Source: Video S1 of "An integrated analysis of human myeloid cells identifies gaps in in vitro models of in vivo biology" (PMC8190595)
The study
The authors combine published gene expression data from about 900 human samples (monocytes, macrophages, dendritic cells) into one reference atlas. They use it to compare cells taken directly from blood or tissue, cells kept in culture, and cells derived in a dish, including macrophages made from human pluripotent stem cells (PSC).

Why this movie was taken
To look at the behaviour of live PSC-derived macrophages alongside the expression data on efferocytosis (uptake of dying cells) and lipid handling. The cells had no inflammatory activation. The paper names two human PSC lines, PB001.1 and HDF51, but does not say which is filmed. Single panel, greyscale transmitted light; no fluorescent marker is mentioned and no labels are visible in the two frames seen. The culture conditions for this movie, microscope, frame interval, duration and scale are not given in the text available. The file has 810 frames, only about 333 distinct, so many are repeats.

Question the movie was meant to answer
How do unstimulated PSC-derived macrophages behave towards other cells around them in culture?

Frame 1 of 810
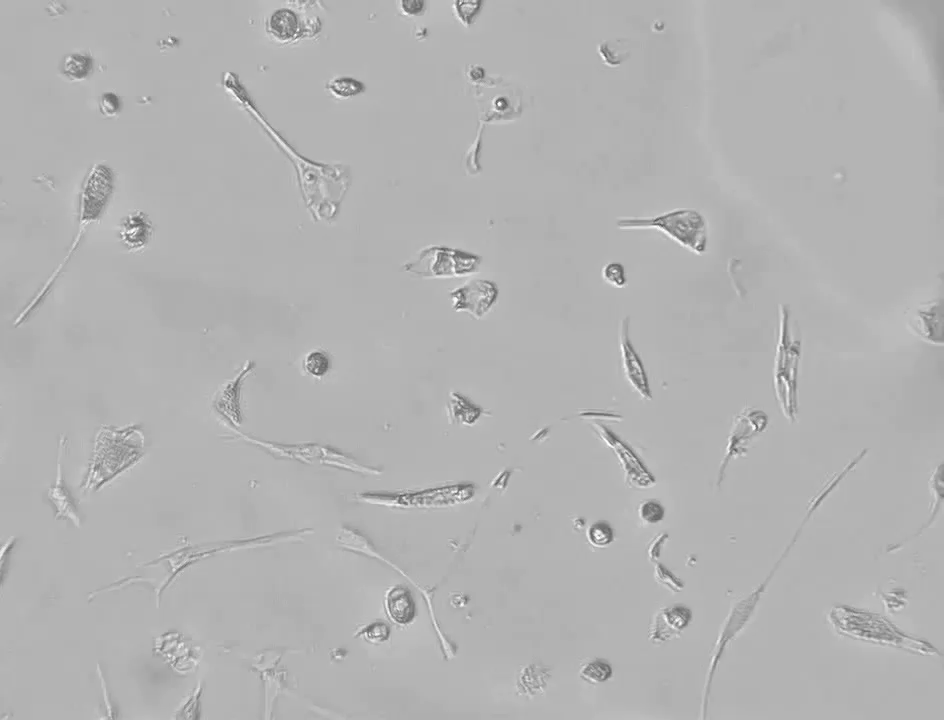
Human macrophages made from pluripotent stem cells sit sparsely on the culture surface, adherent and polarised without any inflammatory stimulus. Many stretch a granular body into one or two long thin processes, and some pair a broad, flat lamella with a narrow tail, the shape expected of cells that crawl by pushing actin forward and dragging a still-attached rear. Others are compact or spindle-shaped, so the population is mixed, and a few of the thinnest cells could be another adherent type, since no marker identifies them.

Among them lie small round cells, knobbly or spiky bodies and scattered fragments. These are probably loosely attached, dying or dead cells, the potential prey, although a round cell may simply be unspread. In other work, macrophages recognise phosphatidylserine on dying cells, wrap them in an actin-driven cup and digest them in lysosomes, which leaves them a load of cholesterol and other lipid to store or export. The movie asks whether resting cells do this unprompted.

Several macrophages already hold vesicles or vacuole-like compartments, and some round bodies touch or overlap spread cells. That fits active endocytosis or earlier meals, but one frame cannot separate contact from engulfment, or show who is moving.

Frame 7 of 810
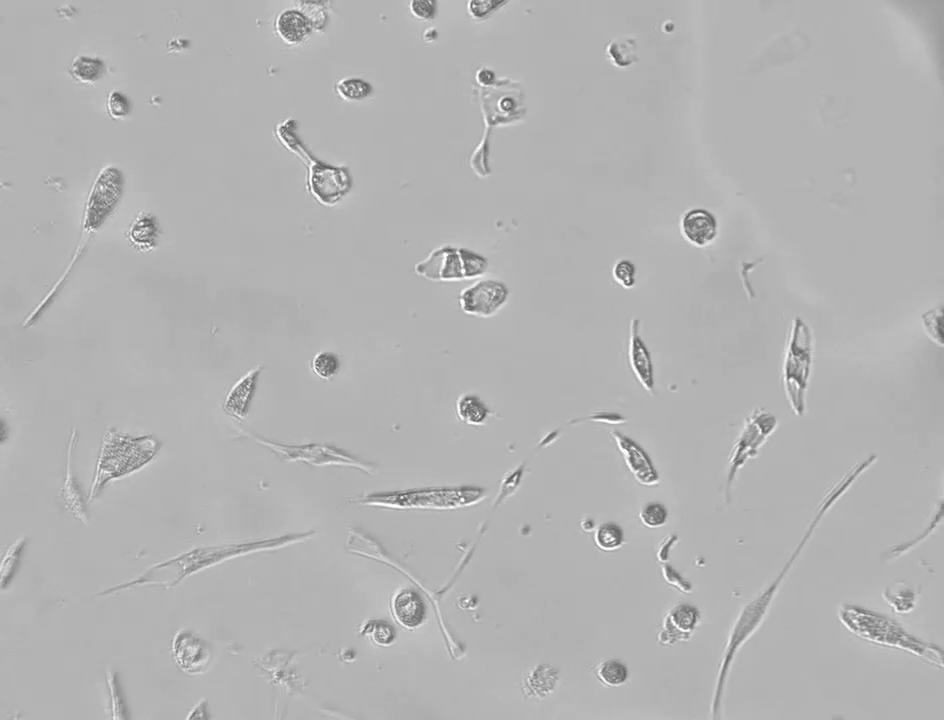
Several macrophages are pulling in their protrusions and rounding up, more than they are crawling. The fan-shaped cell loses its tail and lamella in one abrupt step and becomes a compact sphere. The long-tailed cell shortens more gradually: its far tip is drawn toward a body that stays in place and whose lamella also contracts, so this is retraction rather than forward travel. Two ragged, angular cells also become more compact. Myosin-driven contraction combined with release of adhesions would probably produce this, with membrane and cytoplasm drawn back into the body.

Many thin cells stay stretched, so the response is selective. Yet most of the change falls in one step, between frames 3 and 5, when the whole field also shifts slightly. A shared disturbance such as handling or cooling, or a longer gap between exposures, therefore fits at least as well as normal shape cycling.

The conversion of a spread cell into a sphere strengthens the caution that round cells are not necessarily dying prey. No engulfment is evident, and the small round bodies beside or over spread cells keep their positions.

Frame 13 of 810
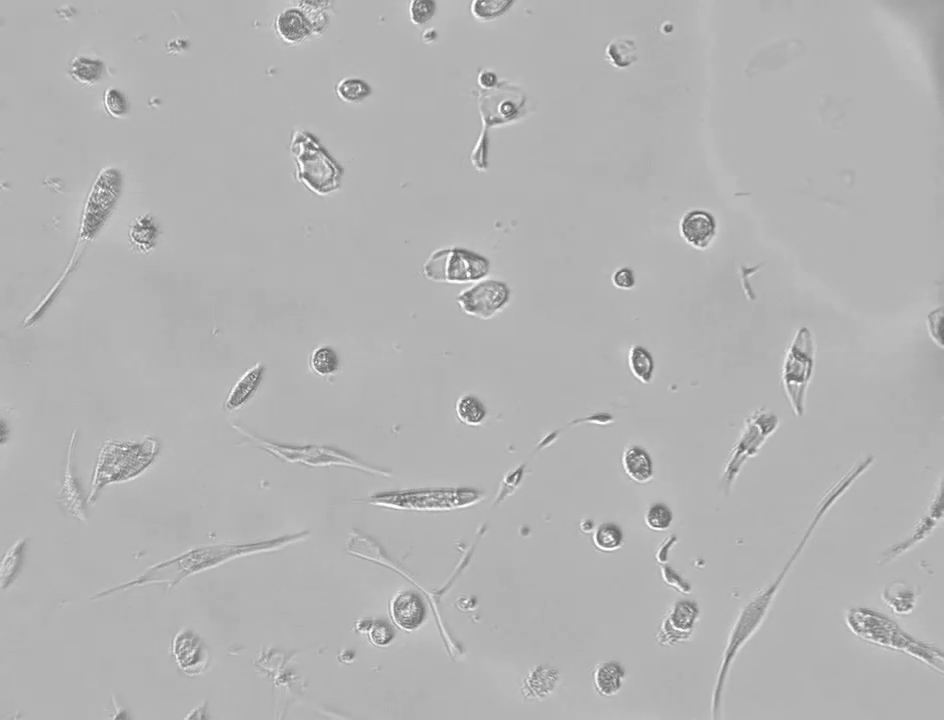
Contraction still outweighs spreading, and it now reaches more macrophages. In the tailed cell, tip and body draw toward each other, briefly throw out angular points, and merge into one short, ruffled cell. The dark granular knob at the tip ends up within its outline; it is probably the cell's own tail end, though something gripped by the tail would be hauled in the same way. The slender spindle withdraws its long upper process into a nearly stationary body, and the oblong cell below it rounds up as well; a triangular cell narrows to a spindle. Adhesions probably give way locally while actomyosin pulls membrane inward, and the ruffles suggest that actin is still assembling at the edge.

The cells reach these shapes at different moments, but most change in the same direction. A shared early stress, with each cell letting go in its own time, explains that bias at least as well as individual cycling. One very thin cell lengthens its process, so the field is not contracting uniformly.

A small lobe on one round cell disappears abruptly. It could be a bleb withdrawn, a neighbour shifted out of view or a particle taken up. The round bodies on the flat tailed cell remain distinct, so engulfment is still unproven.

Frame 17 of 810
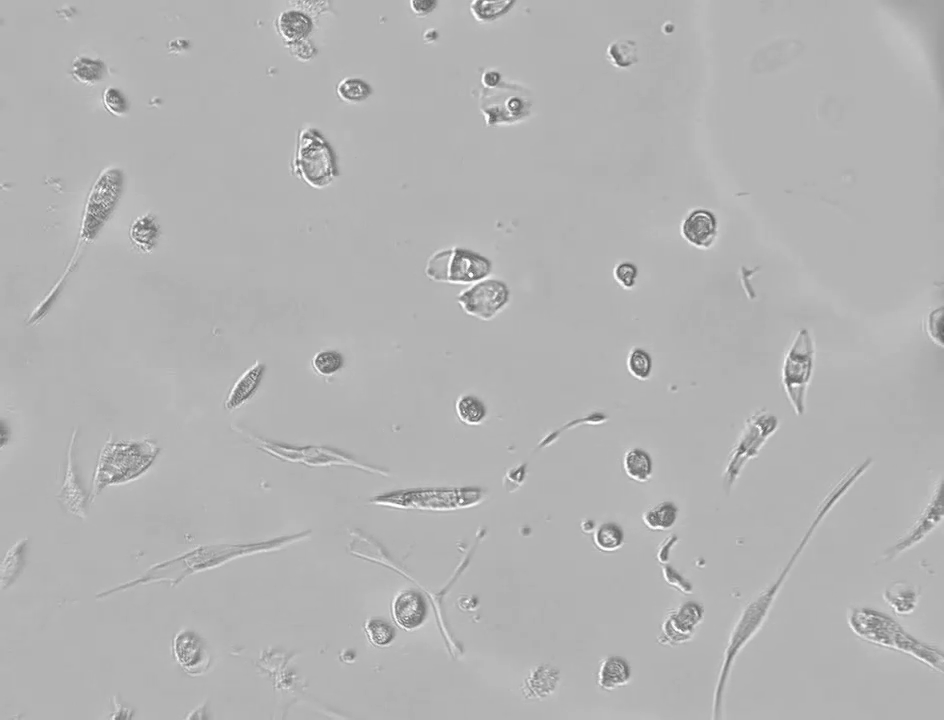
A second flat macrophage now loses its rear: the cell carrying the round bodies keeps its long tail at first, then pulls it in abruptly, leaving only a short corner on a body that barely moves. The delay followed by sudden recoil suggests tension held by an adhesion until it gave way. Both round bodies stay distinct as the cell contracts, so they are firmly associated with it, though whether inside or on top remains unclear.

The fine thread joining the branched thin cell to the beaded one also parts, leaving a gap between shortened ends. Its beading fits a stretched membrane tether or retraction fibre, perhaps thinned until it failed.

Two round cells abruptly grow side lobes, probably pressure-driven blebs, which healthy as well as dying cells make. Beside the branched cell, a small satellite merges into its round neighbour and is no longer separate. It lay where that cell had a tapered process in the first frame, so withdrawal of its own protrusion is likelier than uptake. Most elongated cells hold their shape.

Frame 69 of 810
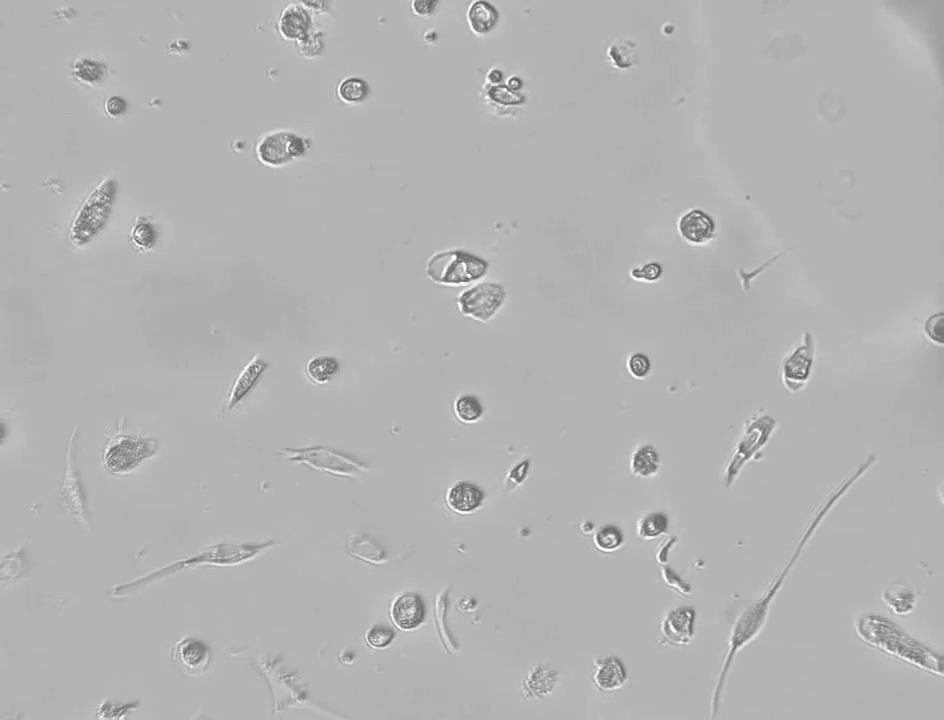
Macrophages keep withdrawing their processes, and together they now cover about a fifth less of the surface than soon after the start. One extends again, however, so rounding need not be permanent. The spindle near the centre shows the mechanics: its cytoplasm gathers at one end while a thin tail stays anchored at the other, then the tail recoils and leaves a round cell. Actomyosin probably contracts the body before the last adhesion fails. The two-process cell on the far side rounds up, then sends out processes, first on one side and then on the other, so its actin protrusion machinery still works.

The macrophage that hauled in its long tail now carries a dark round lobe at its margin, either the retracted tail or a body held there. A small particle rides on its edge for a while and is then dropped, so it handles debris without keeping it.

The beaded strand fuses into one rod and shrinks to a small angular body, so it was a continuous stretched cell or cell fragment rather than just a tether, as I suggested. The branched form separates into two pieces, either overlapping cells parting or one cell breaking.

As the flat macrophage contracts, its two round bodies end up side by side at its margin. This favours surface attachment over completed uptake, though bulging internal cargo remains possible.

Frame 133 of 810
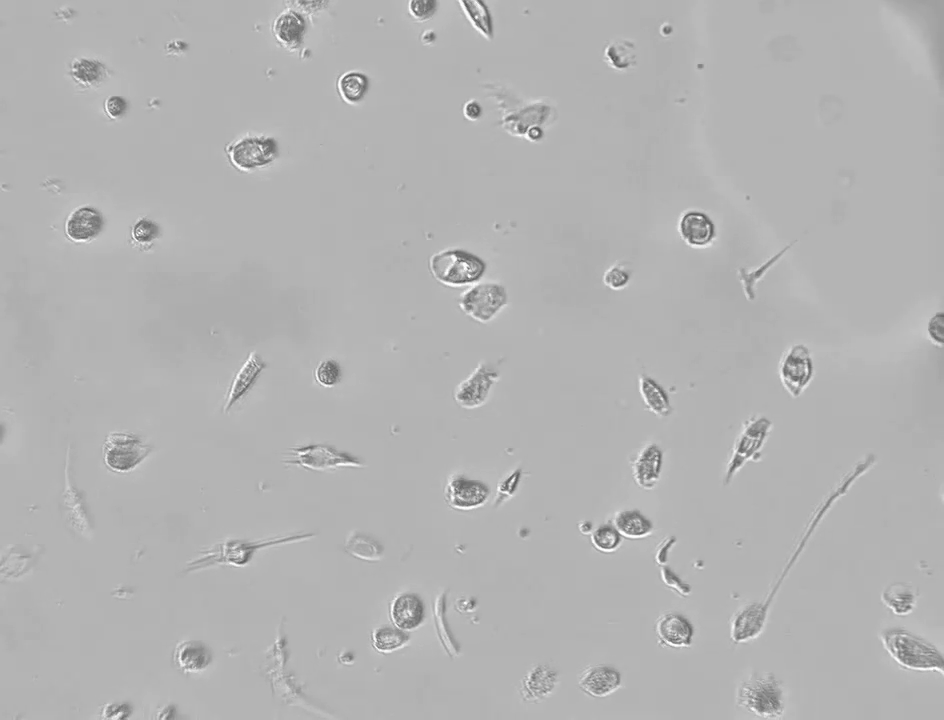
Rounded macrophages are now re-spreading, the strongest evidence yet that rounding is a reversible phase and not death. Near the centre, a sphere elongates and then puts out a broad lamella; two round cells to its side become tapered, probably through renewed actin assembly and adhesion. Others still contract: the oblong cell rounds gradually, and the long thin cell draws in its lower process while its upper one stays stretched. Across the field from the earlier two-process cell, another cell with two long processes breaks off its rear tail, leaves the tip behind as a fragment, and lengthens the opposite process.

The macrophage carrying two round bodies crawls and re-spreads with one still at its edge, while a similar body appears free behind it. It was probably dropped, so contact need not lead to uptake and the attachment was less firm than I suggested, though a drifting cell could look the same. The macrophage with the dark lobe loops round and returns to the particle it had dropped. The particle stays visible at its margin, so this is contact and not uptake.

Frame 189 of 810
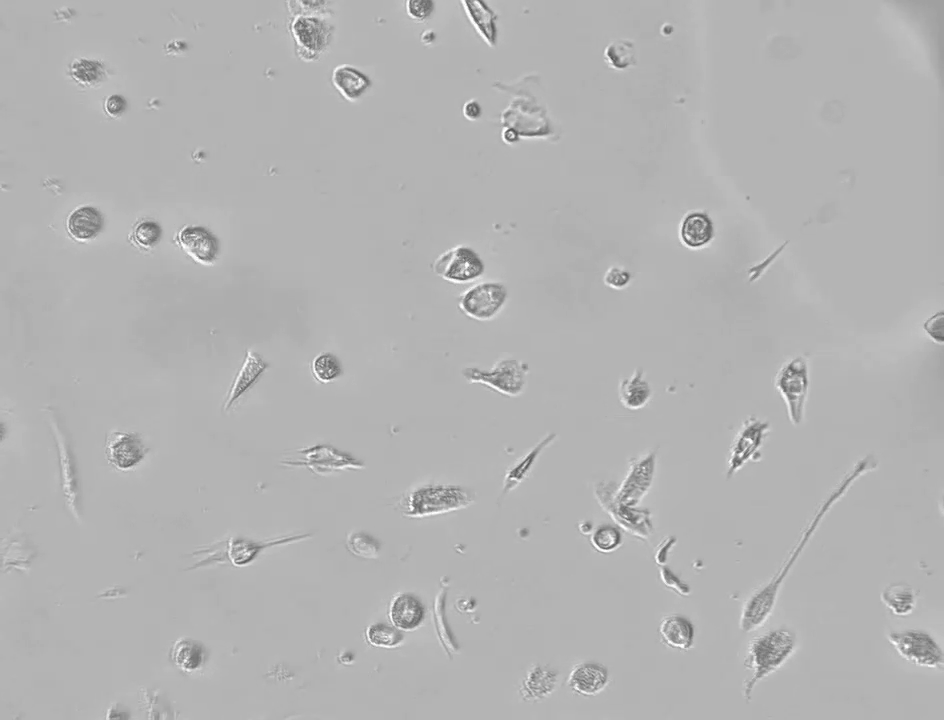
Macrophages are now exploring their surroundings, with re-spreading and crawling outweighing contraction. On the far side, one spindle rounds up and then regrows a tapered tail, completing the rounding and spreading cycle within this interval. A central cell compacts, then extends along a new axis, so rounding probably lets it reset front and rear. Another round cell abruptly flattens into an oblong, and a short spindle lengthens steadily.

Contact does not commit them to eating. The macrophage with the dark lobe drags the small particle a short way, leaves it behind again, then crawls to a small round cell, stretches against it and compacts beside it, leaving that intact too. The dark lobe trails at its rear and is drawn out as the cell stretches. Two other macrophages spread into each other and stay overlapped by a ragged lamella, while the round cell and its tiny satellite beside them persist. The flat macrophage still has a round body at its margin. Recognition probably requires more than touch, such as exposed phosphatidylserine, though slow uptake remains possible.

One very thin cell shortens, then disappears, leaving faint residue; it may have detached or broken up.

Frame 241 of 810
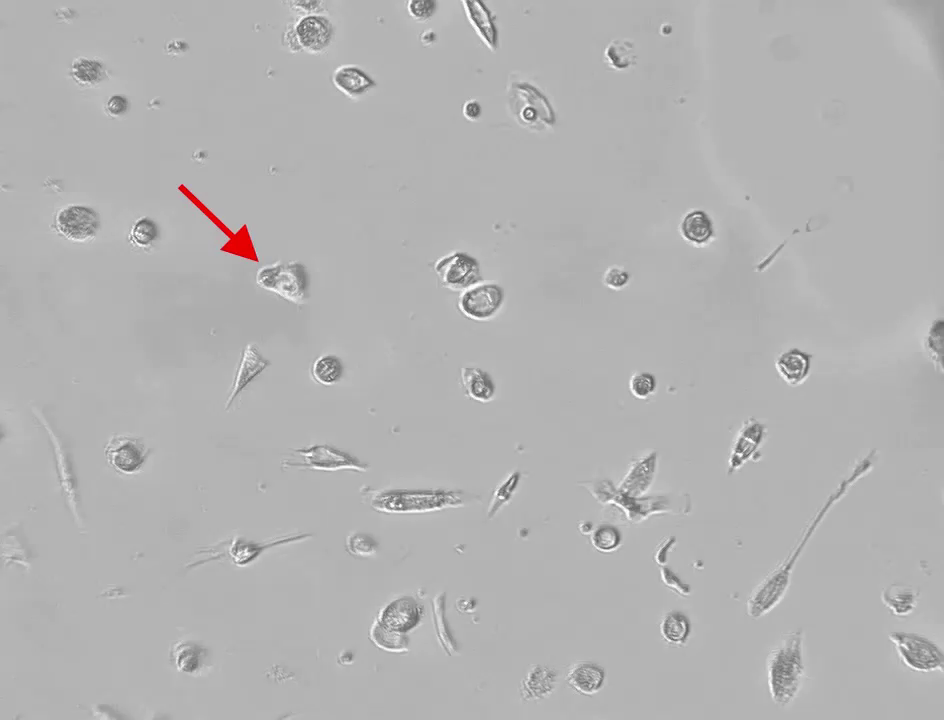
The macrophage next to the intact small round cell now leaves it without eating it, crawling toward open space and then slowing. This supports my point that touch alone is not enough. Its outline becomes angular, with a lobed front and rounded compartments inside; one lies where the dark lobe had been drawn close, and could be that lobe, an earlier meal or a vacuole. The authors' arrow singles this cell out, perhaps for what it carries. The stillness near the end is repeated frames, not cells pausing.

The strongest uptake candidate is the flat macrophage: as it reshapes into a smooth oval, the round body shifts quickly from its margin to well inside its outline, where it lies in the last distinct frames. That could be an actin cup closing around the body, or the cell sliding beneath it. Near the bottom of the field, one member of a touching pair spreads a crescent around its round neighbour, either an early cup or a lamella passing underneath.

Shape cycling continues elsewhere: a tailed central cell turns, elongates and compacts, the two-process cell rounds up, and a large macrophage loses its tail, rounds and re-spreads.

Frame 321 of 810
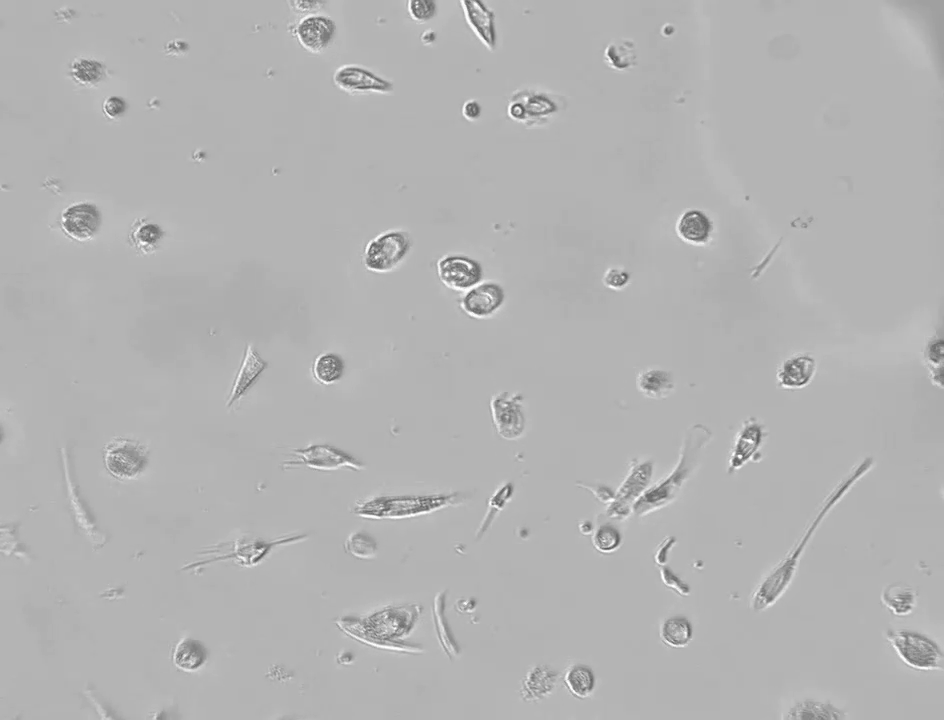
The arrowed macrophage is now crawling toward a touching pair of cells, changing from angular to a smooth oval as it closes most of the gap. This could be directed migration toward a cue from them, but a random path would look the same. The stillness around the arrow was indeed repeated frames, since the whole field resumes together.

The flat macrophage weakens my uptake candidate: as it becomes ragged and contracts along a new axis, its round body returns to the margin. A sealed phagosome could be carried there, but a body stuck to the surface now fits at least as well. In the lower pair, the crescent broadens into a long tapered lamella around or beneath the round partner, whose outline remains visible, so engulfment is still unproven.

The overlapped macrophages reorganise as one drives out a long lamella away from the other, sparing the round cell and satellite beside them. A central cell flattens, crawls and compacts again, and a large granular cell rounds, re-spreads and moves off, so shape cycling continues.

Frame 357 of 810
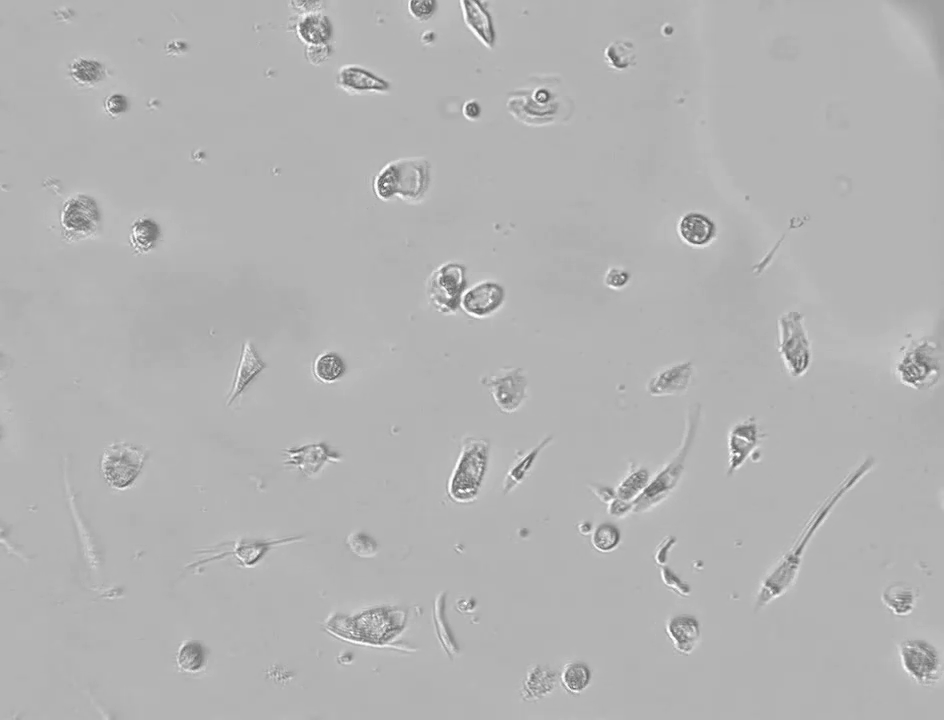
The arrowed macrophage turns away before reaching the touching pair. It pushes a broad, clear lamella out on the side facing open space, gathers its granular body behind it and crawls off, so my suggestion of a cue from the pair is weakened. Actin assembly has probably switched to a new front. The upper member of the pair meanwhile ruffles, briefly reaches onto its partner, withdraws and stretches along the contact; the partner stays a smooth, intact oval.

The flat macrophage re-spreads into a wide, thin sheet, and its round body moves from the margin back inside the outline. This shuttling with cell shape fits a body carried on the surface, or an internal one, but shows no engulfment. In the lower pair, the granular partner flattens so that its edge blends with the clear, tapered sheet, but its granular body is still visible over it. The sheet therefore seems to be passing beneath the cell, not closing around it.

Repolarisation is widespread: a long striped cell contracts into an oblong along a new axis, and its spindle neighbour loses one process and grows another on the opposite side.

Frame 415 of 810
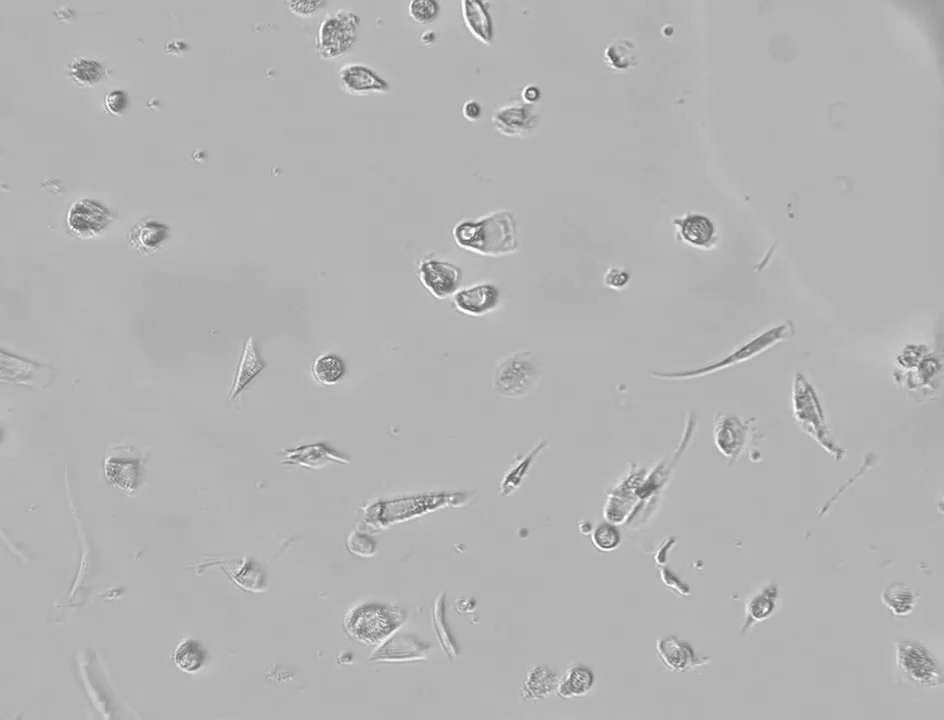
Macrophages are showing again that close contact need not become uptake. The round body on the flat macrophage travels from one margin to the other as the cell changes shape, then rides at its edge as the cell contracts. It was therefore probably on the surface, not in a sealed phagosome. In the lower pair, a clear triangular cell or fragment now emerges from beneath a rounded granular cell, so the crescent was crawling under its partner rather than engulfing it.

The arrowed macrophage, which I said was crawling off, swings its lamella round and comes alongside the touching pair, steering by where actin assembles. A rounded, sharply bordered compartment travels with its body. The pair's members press together and part repeatedly, both intact.

The striped oblong cell turns, stretches and reaches a small round cell without visibly eating it. The long-tailed cell compacts, leaving a thin beaded strand behind, perhaps because its adhesions outlast its membrane. A central cell fades to a faint granular disc, from extreme flattening or lysis.

